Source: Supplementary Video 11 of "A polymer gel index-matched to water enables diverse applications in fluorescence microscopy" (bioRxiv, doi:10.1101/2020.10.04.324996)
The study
The authors test BIO-133 as a mounting material for fluorescence microscopy of cells, Drosophila tissue and C. elegans, including samples that are stimulated with chemicals or light during imaging.

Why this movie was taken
It is the optogenetic test. A C. elegans (strain NZ1091, grown with all-trans retinal, briefly treated with tetramisole) is embedded in a BIO-133 disk. It expresses the red-light-activated cation channel Chrimson (odr-7 promoter) and the calcium indicator GCaMP2.2b (gpa-6 promoter); the paper names the AWA chemosensory neuron for this GCaMP label. Red light (617 nm) is pulsed repeatedly from below. Left: GCaMP fluorescence (grey, brighter when calcium rises), lateral maximum projection of single-view diSPIM light-sheet volumes. Boxes mark dendrite (red), axon (blue) and soma (magenta). Right: dF/F0 traces in matching colours; the red dashes above probably mark light pulses. The clock runs from 1 to 599 s. A typical acquisition was one volume per second with a 20 s stimulus every minute. Scale bar 10 µm.

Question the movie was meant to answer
Does GCaMP fluorescence change with repeated red-light pulses, and how does it behave in each part of the neuron?

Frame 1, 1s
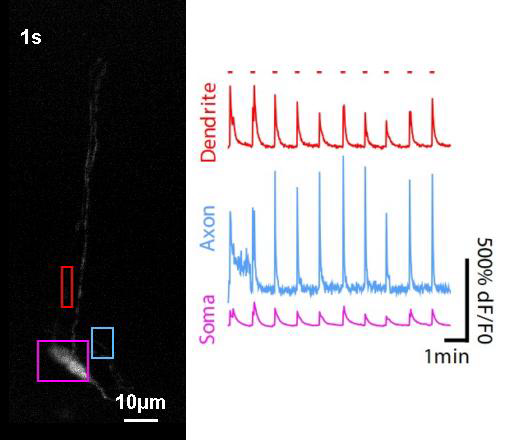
The system is an AWA olfactory neuron in the worm's head. Its soma sends a long, unbranched dendrite to the nose, where a sensory cilium normally samples attractive odours such as diacetyl, and an axon into the nerve ring, where it signals to other neurons. In other work, odour receptors depolarise AWA and calcium enters through voltage-gated channels, sometimes as calcium spikes. Here Chrimson, supplied with retinal, bypasses odour detection: red light should open this cation channel and depolarise the membrane. GCaMP then reports the calcium rise in each compartment, while tetramisole limits movement by paralysing muscle.

At 1 s the neuron appears to be near rest. The soma glows moderately, probably because its thick cytoplasm holds much indicator even at low calcium, so its brightness alone does not mean activity. The boxed dendrite and axon segments are almost dark, as expected of thin processes at low calcium. Faint paired strands run toward the nose; the second may be the dendrite of the contralateral partner, though this projection cannot settle that. The plotted traces already cover the whole recording, so they show what is coming, not the present state. The test is whether each compartment's calcium rises with every pulse and recovers between pulses.

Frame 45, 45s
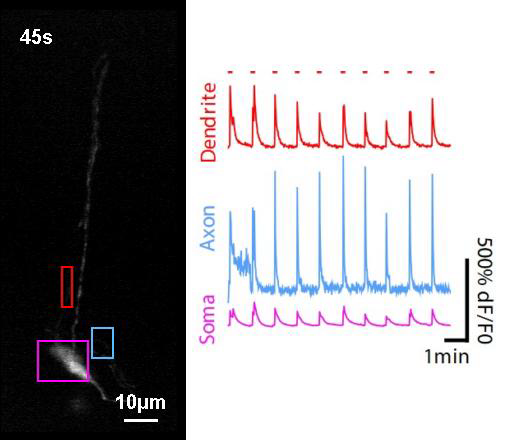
The first stimulus activates two apparent AWA cells in turn, and both are now recovering. At 6 s GCaMP jumps within a single 1 s frame in the boxed cell's nose-side soma, dendrite and axon, fitting Chrimson depolarisation that opens voltage-gated calcium channels throughout the cell; Chrimson may also pass some calcium itself. About 8 s later, at 14 s, a second set of structures brightens just as abruptly: the neighbouring beaded dendrite, the rear of the soma and the process leaving it, probably an axon that loops back past the boxed one. These separate onsets replace the single-neuron reading with two overlapping cells, so the soma box mixes both and the axon box catches the second cell's process at its edge.

The boxed axon loses half its rise in 2 s. The boxed dendrite and soma instead pause near half height from about 10 to 16 s before falling further, so weaker calcium entry probably continued after the first burst. From 23 to 45 s pumps and buffers clear calcium and GCaMP releases it, leaving both somata slightly brighter than at 1 s. The displayed axon is back near its resting brightness by about 22 s, so the raised, ragged stretch in the plotted axon trace is not good evidence of residual calcium.

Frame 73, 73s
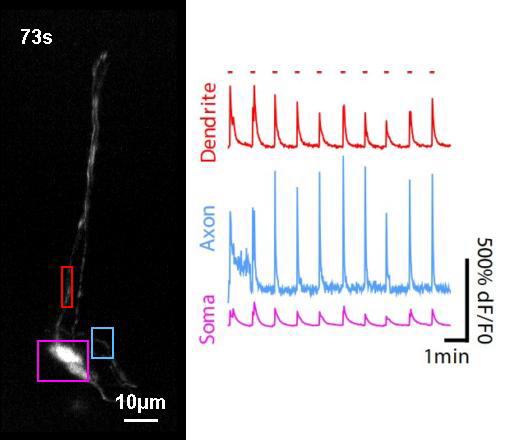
A second pulse makes the boxed cell fire two calcium transients in quick succession, while the second cell stays silent. GCaMP is low and steady until 66 s. At 67 s the soma, dendrite and axon all brighten in the same frame, then begin to dim. At 71 s all three jump again: the nose-side soma and dendrite rise well above the first step, and the axon regains about three quarters of its first peak. By 73 s the axon has already lost much of this second rise, while the soma and dendrite remain bright.

The bright soma at 73 s therefore reflects a second burst of calcium entry added to an uncleared first load, not slow filling of a large cell body. Two calcium spikes within one light pulse would fit, as AWA fires all-or-none calcium spikes in other work [PMC9120479], but a flicker in the light cannot be excluded. The axon still clears fastest, probably because a thin process has much membrane for little cytoplasm.

The rear of the soma, its trailing process and the beaded dendrite do not rise at all. The cell that fired 8 s late to the first pulse has thus so far failed to respond to this one, perhaps because its Chrimson drive sits close to its firing threshold.

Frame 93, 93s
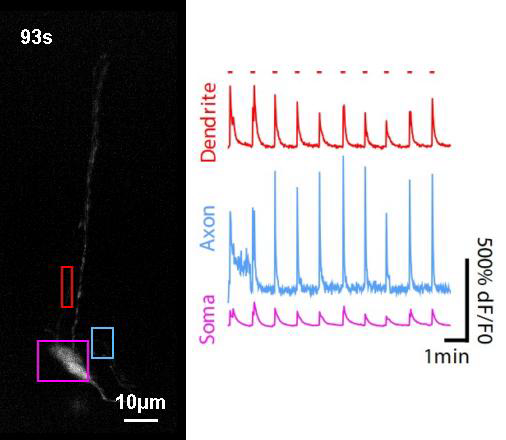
The boxed cell is now recovering from its double transient, clearing calcium as pumps and buffers outpace entry. Its soma halves its rise about 8 s after the 71 s peak and then fades more slowly; by 93 s it is fainter than the second cell's soma beside it. The axon halves in about 2 s and is back near rest by about 80 s, while the dendrite takes until roughly 85 to 90 s. This soma can be followed on its own here, so it gives better evidence than the first pulse that the cell body clears calcium more slowly than its processes, although slow GCaMP unbinding adds to every decay.

The second cell's trailing process and beaded dendrite stay flat, and its soma still loses a little of the glow left from its response to the first pulse. It did not respond late this time, so the second pulse failed to recruit it. Reduced excitability after its first transient or Chrimson drive near threshold could explain that. Whether the boxed cell's decay began at light-off or through adaptation under light cannot be told from the movie panel.

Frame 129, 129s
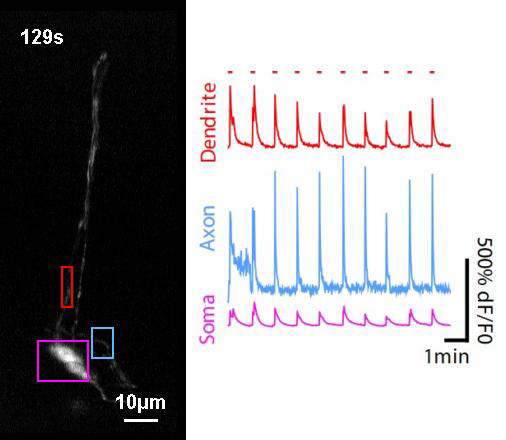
The boxed cell is firing its third calcium transient after returning to a low resting level. From 93 to 123 s its soma kept losing calcium slowly, while the boxed dendrite and axon stayed almost dark. At 127 s the nose-side soma, the dendrite from soma to nose and the axon all brighten within the same 1 s frame, fitting Chrimson depolarisation that opens voltage-gated calcium channels throughout the cell. Which compartment led is hidden within that second. By 129 s the axon has already lost about two thirds of its rise, whereas the soma and dendrite are still bright. The roughly one-minute spacing, matched by the third dash and trace peaks, argues for light-driven rather than spontaneous activity.

The second cell's soma, trailing process and dendrite again do not rise, and the brightening of the shared dendrite bundle is the boxed cell's. Because this cell responded strongly to the first pulse, it clearly can be driven, and a further minute of rest has not restored that response. A drive close to an all-or-none threshold would fit better than a lack of functional Chrimson.

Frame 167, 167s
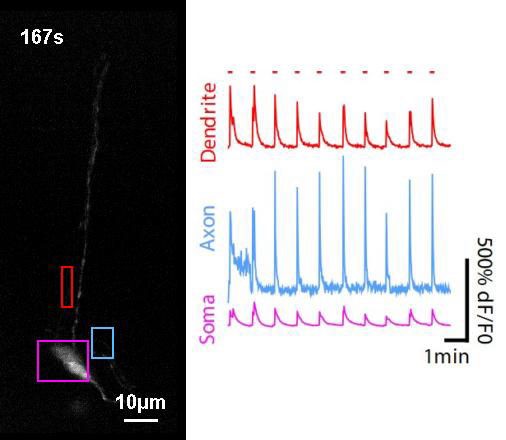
The boxed cell is clearing its third calcium load and ends close to rest before the next pulse. GCaMP in its soma has already dropped by 135 s, then fades more slowly, leaving a weak glow at 167 s. The boxed dendrite and axon are only faint at 135 s and essentially lost by about 142 to 148 s. This repeats the order seen after the second pulse, so slower soma recovery looks like a stable property, probably set by its small membrane area relative to its volume.

The response started after 123 s, so if this pulse lasted the typical 20 s, the fall began with the light still on. That would favour adaptation, perhaps Chrimson desensitisation, calcium-channel inactivation or repolarising potassium current, but light-off is not marked in the image panel.

The second cell's soma, trailing process and beaded dendrite persist with little change, so its glow probably reflects resting GCaMP rather than a delayed response. Its steadiness also argues against bleaching or defocus as the main cause of the boxed cell's fading.

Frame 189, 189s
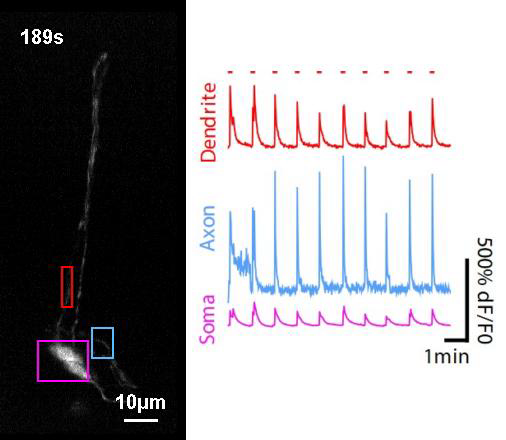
The boxed cell fires its fourth calcium transient from a settled resting state. Its soma holds a low, nearly flat glow from 167 to 186 s, with the boxed dendrite and axon almost dark, so entry and clearance had come close to balance. At 187 s GCaMP jumps in the soma, the dendrite up to the nose and the axon through its box and beyond, all in the same 1 s frame. This fits Chrimson depolarisation spreading rapidly and opening calcium channels throughout the cell; which compartment led is still unresolved. By 189 s the axon has already lost about three quarters of its rise, while the soma and dendrite have lost less than half.

The second cell's trailing process and dendrite stay unchanged, so it misses this pulse too. Its steady glow inside the soma box probably raises F0 and dilutes the soma's dF/F0, so the small soma trace need not mean little calcium entry. In the images the dendrite and soma rise about a fifth less than at the third pulse, but the axon rises just as far. This could be slightly weaker drive or chance variation rather than adaptation of the whole cell.

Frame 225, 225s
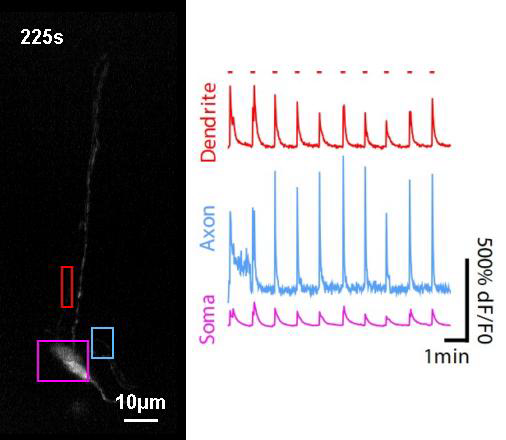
The boxed cell is clearing its fourth calcium load, again emptying its processes before its soma. The axon is within about a tenth of its rise by 191 s, and only a barely detectable thread remains. The dendrite takes until about 201 to 207 s, while the nose-side soma still holds about half its rise at 195 s and keeps fading to 225 s, when it glows more weakly than the second cell's soma. This clear repeat fits extrusion and buffering acting faster in thin processes than in the bulky soma, with GCaMP unbinding slowing each decay.

On the plot each dash covers roughly 10 to 13 s and each transient rises near its middle. If those marks are to scale and aligned, the axon lost most of its signal with several seconds of light still to come. That favours calcium-channel inactivation or repolarising potassium current for the axon, whereas light-off could contribute to the slower dendrite and soma decay.

The second cell's soma, trailing process and beaded dendrite hold steady, so neither cell is visibly overloaded with calcium after four pulses.

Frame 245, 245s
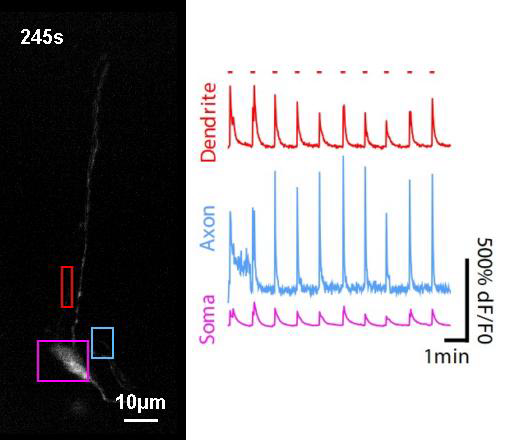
The boxed cell has settled back to rest, with calcium entry and clearance close to balance before the next pulse. Its soma keeps a weak, nearly flat GCaMP glow from 225 to 245 s, and its dendrite and axon stay almost dark. No transient starts, and the fifth is due within seconds if the one-minute rhythm holds.

This quiet stretch matters because imaging presumably continues about once per second with GCaMP's blue excitation, which in other work can partly activate Chrimson. The boxed cell shows no extra rise under that light, so crosstalk appears too weak to trigger a transient here, although a small constant depolarisation hidden in the baseline cannot be excluded. It also further weakens the case for spontaneous firing.

The second cell's soma, trailing process and beaded dendrite vary only within frame-to-frame noise, so its glow still looks like resting indicator rather than a late response.

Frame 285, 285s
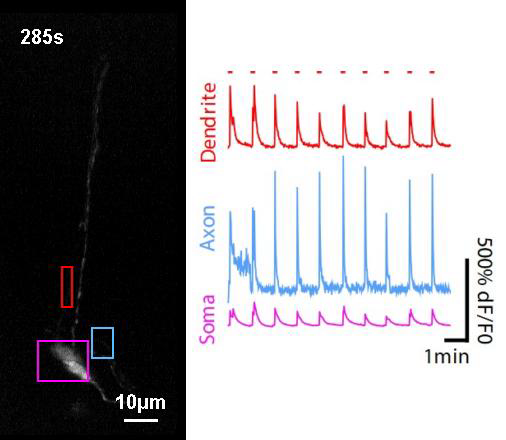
The boxed cell fires its fifth calcium transient on schedule, then clears it almost completely. At 247 s GCaMP jumps in the soma, dendrite and axon within one frame. The axon loses half its rise in about 2 s and is only a thin thread by 252 s. The soma and dendrite fall for about 3 s, then nearly hold their level until about 256 s before declining faster, as after the first pulse. This pause suggests that some calcium kept entering, perhaps through sustained Chrimson current or small further channel openings, after the initial burst ended. The dendrite is nearly lost by 265 s, and the soma declines to a weak glow at 285 s.

In the images the axon's rise equals the fourth's, and the part of the dendrite nearest the soma rises less. The larger fifth axon peak on the plot is not reproduced there, so the two traces moving in opposite directions are weak evidence for local differences in calcium-channel opening.

The second cell's soma, trailing process and dendrite again show no response.

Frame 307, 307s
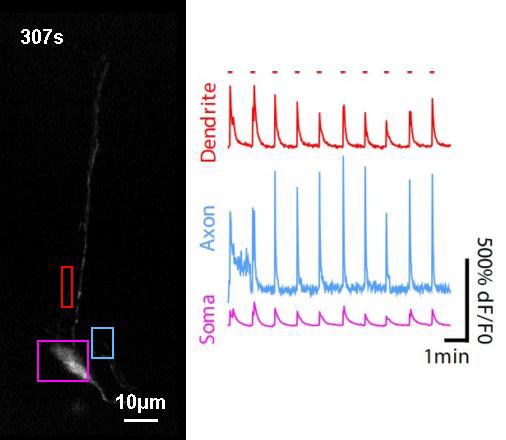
The boxed cell stays at rest between its fifth and sixth pulses, with calcium entry and clearance roughly balanced. Its soma keeps a weak GCaMP glow from 285 to 307 s, and its dendrite and axon remain almost dark. The hints of these processes at 307 s are no stronger than frame-to-frame flicker, so they are not evidence that the sixth transient has begun. The traces place that rise only a few seconds later.

Five loads have therefore left no obvious calcium build-up. Because the cell returns to a similarly low level before each recent pulse, leftover bulk calcium is unlikely to explain the uneven peak heights. Variation in channel opening during each pulse remains likelier, although slow channel inactivation could persist without showing in GCaMP.

The second cell's soma, trailing process and beaded dendrite also hold steady, with no sign of a delayed response to the fifth pulse.

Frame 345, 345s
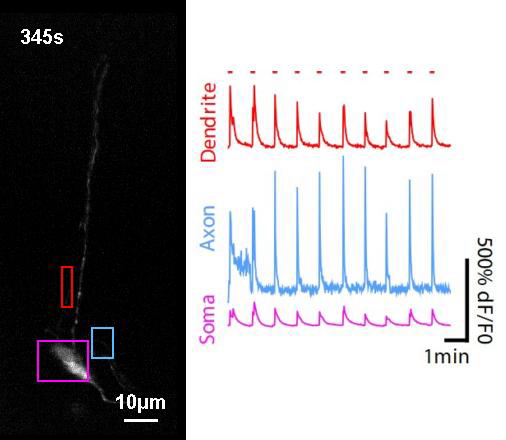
The sixth pulse drives both apparent AWA cells, one after the other. At 311 s GCaMP jumps in the boxed cell's soma, dendrite and axon. At 313 s it jumps in the second cell's soma, beaded dendrite and trailing process, which loops back past the boxed axon. The second cell is therefore silent at some pulses yet responds abruptly and strongly at others, as expected if its Chrimson depolarisation only sometimes crosses the threshold for opening its calcium channels. Input from the boxed cell could also help it across, but the movie cannot show that.

By 320 s the boxed axon is back to rest and the dendrite close to it, while both somata and the beaded dendrite remain raised. At 345 s the boxed cell is near its resting level, whereas the second cell's soma still holds about a quarter of its rise, so its calcium clears more slowly.

The sixth axon peak is the tallest plotted, but the axon in the images rises slightly less than at the first five pulses. Plotted axon heights are thus a poor guide to rundown. The second cell's process explains a small second bump in the axon box at 313 s, not the peak at 311 s.

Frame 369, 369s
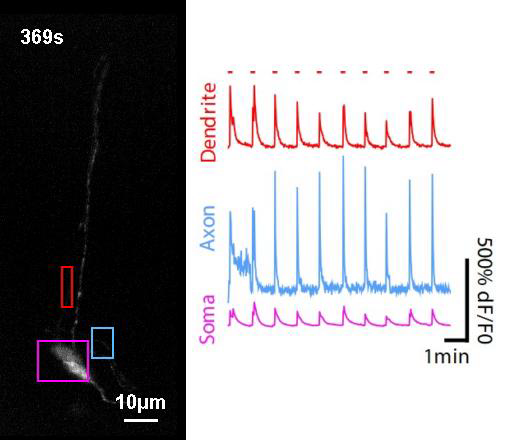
The boxed cell rests before the seventh pulse, with calcium entry and clearance close to balance. From 345 to 369 s GCaMP stays weak and nearly flat in its soma, and its dendrite and axon remain almost dark. A faint axon thread in its box at 369 s is too close to the noise to count as the seventh rise, which the traces place at about this time.

The second cell is still finishing its recovery. Its beaded dendrite and trailing process are back near their usual glow, while its soma dims a little further, from about a quarter to roughly an eighth of its sixth rise. The sixth response therefore left no after-discharge or sustained calcium plateau, only a slow somatic tail. In other work, AWA calcium spikes are ended by potassium currents and calcium-channel inactivation; similar repolarisation, together with Chrimson closing, probably resets both cells here. Whether the sixth pulse left the second cell easier to recruit cannot be read from resting calcium; its response to the next pulse will be the better test.

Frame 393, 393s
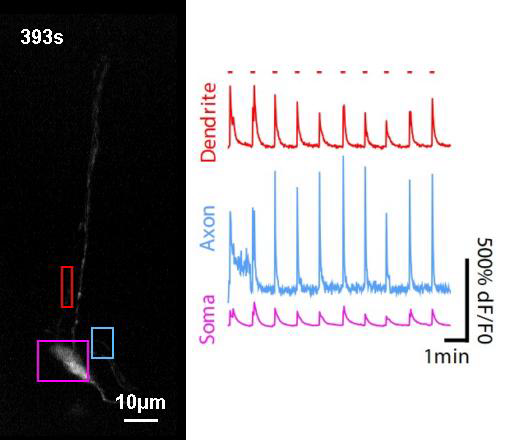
The boxed cell fires its seventh calcium transient and clears most of it within this interval. At 370 s GCaMP jumps in the nose-side soma, dendrite and axon within one frame. The axon has lost about three quarters of its rise by 373 s, when it is only a thin arc in its box, while the soma and dendrite are still clearly raised. The dendrite is nearly lost by about 381 s, and the soma fades more slowly to a weak glow by 393 s.

If the dashes are to scale, the light was probably still on as the axon fell, which again favours calcium-channel inactivation or repolarising potassium current over light-off for that compartment.

The second cell's trailing process and beaded dendrite stay flat in every frame, including those around the boxed cell's onset, so it did not respond even briefly. Its recruitment by the sixth pulse therefore left no obvious facilitation one minute later; a cell still refractory, or a drive that fell just short of threshold, would both fit.

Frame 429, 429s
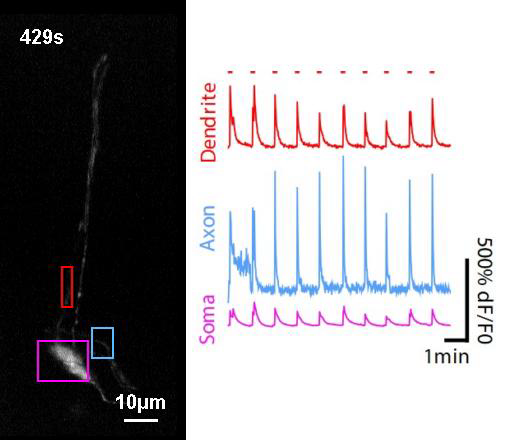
The boxed cell rests until 426 s, then fires a modest eighth calcium transient. Its soma holds a weak GCaMP glow and its processes stay nearly dark up to that point. At 427 s the nose-side soma, the dendrite and the axon brighten within the same frame. By 429 s the soma is still bright and the dendrite is faintly visible from soma to nose, but the axon is only a thin arc, having lost about two thirds of its rise.

In the images this is the smallest rise so far in all three compartments: the soma and axon reach roughly two thirds of their size at the fifth pulse. A shortfall shared by the whole cell points to weaker drive this time, perhaps less Chrimson current or fewer calcium channels opening, rather than to a local change in one process. Gradual bleaching is an unlikely cause, because the resting glow of both cells has stayed nearly constant.

The second cell's trailing process and beaded dendrite do not rise. It has now failed at pulses two to five, seven and eight and responded at one and six, so it behaves as an intermittent responder.

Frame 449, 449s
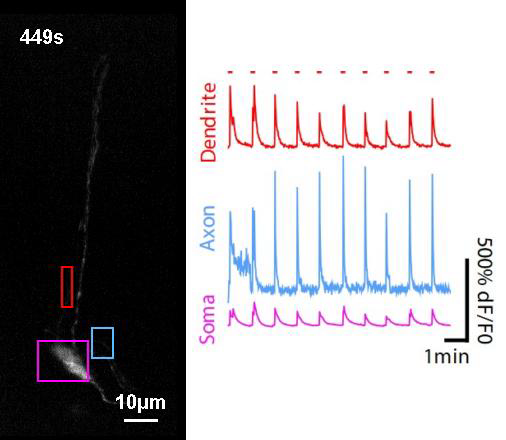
The boxed cell is clearing its small eighth calcium load, but not smoothly. From about 430 to 436 s the soma and dendrite nearly hold their level and the axon lingers as a faint arc, so some calcium probably kept entering after the initial burst, much as after the first and fifth pulses. From then on removal by pumps and buffers wins: the axon is almost lost by about 438 s, the boxed dendrite thins to a trace by roughly 442 s, and the nose-side soma dims to a weak glow at 449 s, fainter than the second cell's soma.

Apart from this pause, the order and rough pace of recovery match those after larger pulses. Removal therefore probably scales with the calcium present, as expected if pumps and buffers are far from saturated, although slow GCaMP unbinding could impose a similar pace on every decay. It also suggests that the weak eighth response came from reduced entry rather than faster clearance.

The second cell's soma, trailing process and beaded dendrite stay steady, so no delayed response to this pulse appears.

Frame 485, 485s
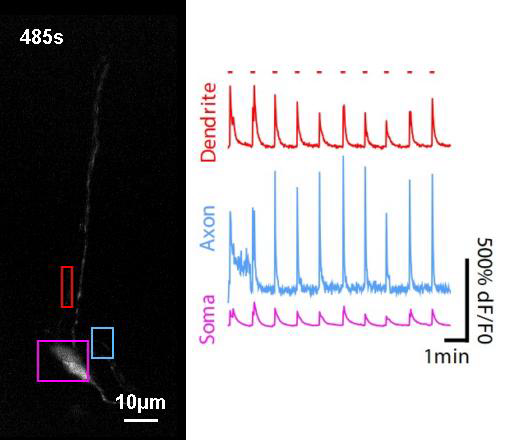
The boxed cell finishes clearing its eighth calcium load and returns to rest. Its nose-side soma dims slightly further after 449 s, mostly early on, then holds a weak, nearly flat GCaMP glow to 485 s. The boxed dendrite and axon stay almost dark. The ninth transient has not begun, though the traces place it only a few seconds later.

The ninth peaks are larger than the eighth in all three compartments, yet resting GCaMP gives no advance sign of this recovery. Whatever weakened the eighth response is therefore probably not leftover bulk calcium; Chrimson's readiness, calcium-channel availability or small differences in resting voltage could change without showing here. The somata and processes also keep their positions within the boxes, so lasting displacement of the paralysed worm is an unlikely cause.

The second cell's soma, trailing process and beaded dendrite remain steady, with no delayed response or spontaneous transient.

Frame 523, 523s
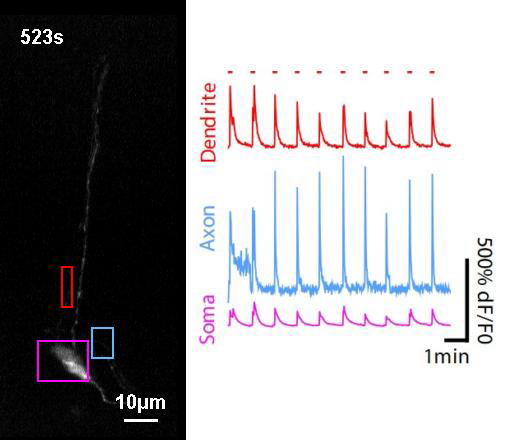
The ninth pulse recruits both apparent AWA cells, but not together. At 490 s the boxed cell's soma, dendrite and axon brighten in one frame, while the second cell's trailing process is unchanged. At 493 s the second soma, trailing process and beaded dendrite jump just as abruptly. By 498 s the boxed axon is nearly dark and its dendrite has lost about two thirds of its rise, whereas the second cell is still bright. This is the second cell's third response, and each has followed the boxed cell's onset, here by 3 s.

A weakly Chrimson-driven cell that charges slowly and crosses its calcium-channel threshold late would explain both the lag and the missed pulses; signalling from the boxed cell is possible but untested. Both cells then clear calcium. By 523 s the boxed soma is near rest, while the second stays slightly raised.

The nose-side soma, which belongs to the boxed cell, rises about a third more than at the eighth pulse, so that cell has partly recovered. The second soma adds a later step, so the plotted soma peak overstates this, and the looping process of the second cell also adds a small bump to the axon box.

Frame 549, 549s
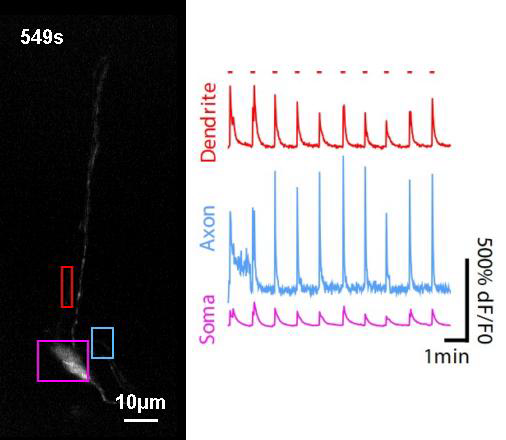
Both apparent AWA cells are quiet before the tenth pulse. The boxed cell is at rest: its soma holds a weak, flat GCaMP glow from 523 to 549 s, and its dendrite and axon stay almost dark, so calcium removal matches entry. The second cell has nearly recovered from its later activation. Its beaded dendrite and trailing process dim back to their usual level, while its soma levels off with about a tenth of its ninth rise remaining. A large cell body clearing calcium slowly, with slow GCaMP unbinding stretching the tail, would fit, and part of the soma trace's slow decay after this pulse may belong to this cell.

Neither cell fires again unprompted, so recruiting both caused no lasting after-discharge. The very faint axon thread and slightly brighter soma at 549 s lie within frame-to-frame flicker, so the boxed cell shows no sign yet of its tenth rise.

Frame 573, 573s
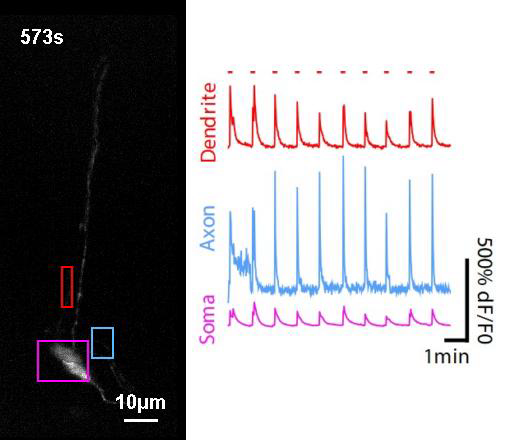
The boxed cell fires its tenth calcium transient, the last one plotted, and clears most of it. At 551 s GCaMP jumps in the nose-side soma, dendrite and axon within one frame. By 553 s the soma is still bright and the dendrite visible, but the axon has already lost about two thirds of its rise and is only a modest arc. The axon is barely detectable by about 557 to 561 s and the dendrite nearly lost by 561 to 565 s, while the soma fades gradually to a weak glow at 573 s.

The second cell's trailing process and dendrite stay essentially flat in every frame, so this pulse failed to recruit it. On the traces, the dendrite and axon peaks exceed the ninth's but the soma peak does not, although the boxed cell's own part of the soma rises about a third more. This confirms that the second cell boosted the ninth soma signal. The dendrite peak nearly matches the third's, so Chrimson, its retinal and the calcium channels remain usable after ten pulses, without progressive rundown.

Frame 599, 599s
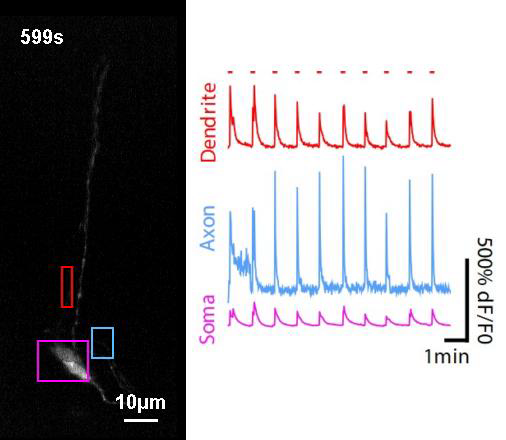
Both apparent AWA cells end the recording at rest. The boxed cell finishes clearing its tenth calcium load: the nose-side soma dims slightly further after 573 s, then levels off at a weak GCaMP glow, while its dendrite and axon stay almost dark. The second cell's soma, trailing process and beaded dendrite hold steady, so no late response like that after the ninth pulse appears; the tenth pulse failed to recruit it.

Ten responses matching ten dashes, with quiet gaps, answer the main question: GCaMP rises repeatedly with light and recovers in every compartment. The plotted axon shows the largest dF/F0 at every pulse and a brief peak, the dendrite an intermediate one, and the soma a small, slow one. Those heights do not rank calcium entry, because resting brightness and the overlapping second cell dilute the soma signal. Chrimson is the likely driver: in other work AWA responded to 617 nm light only when it had both Chrimson and retinal [PMC6894930]. This movie itself includes no such control.

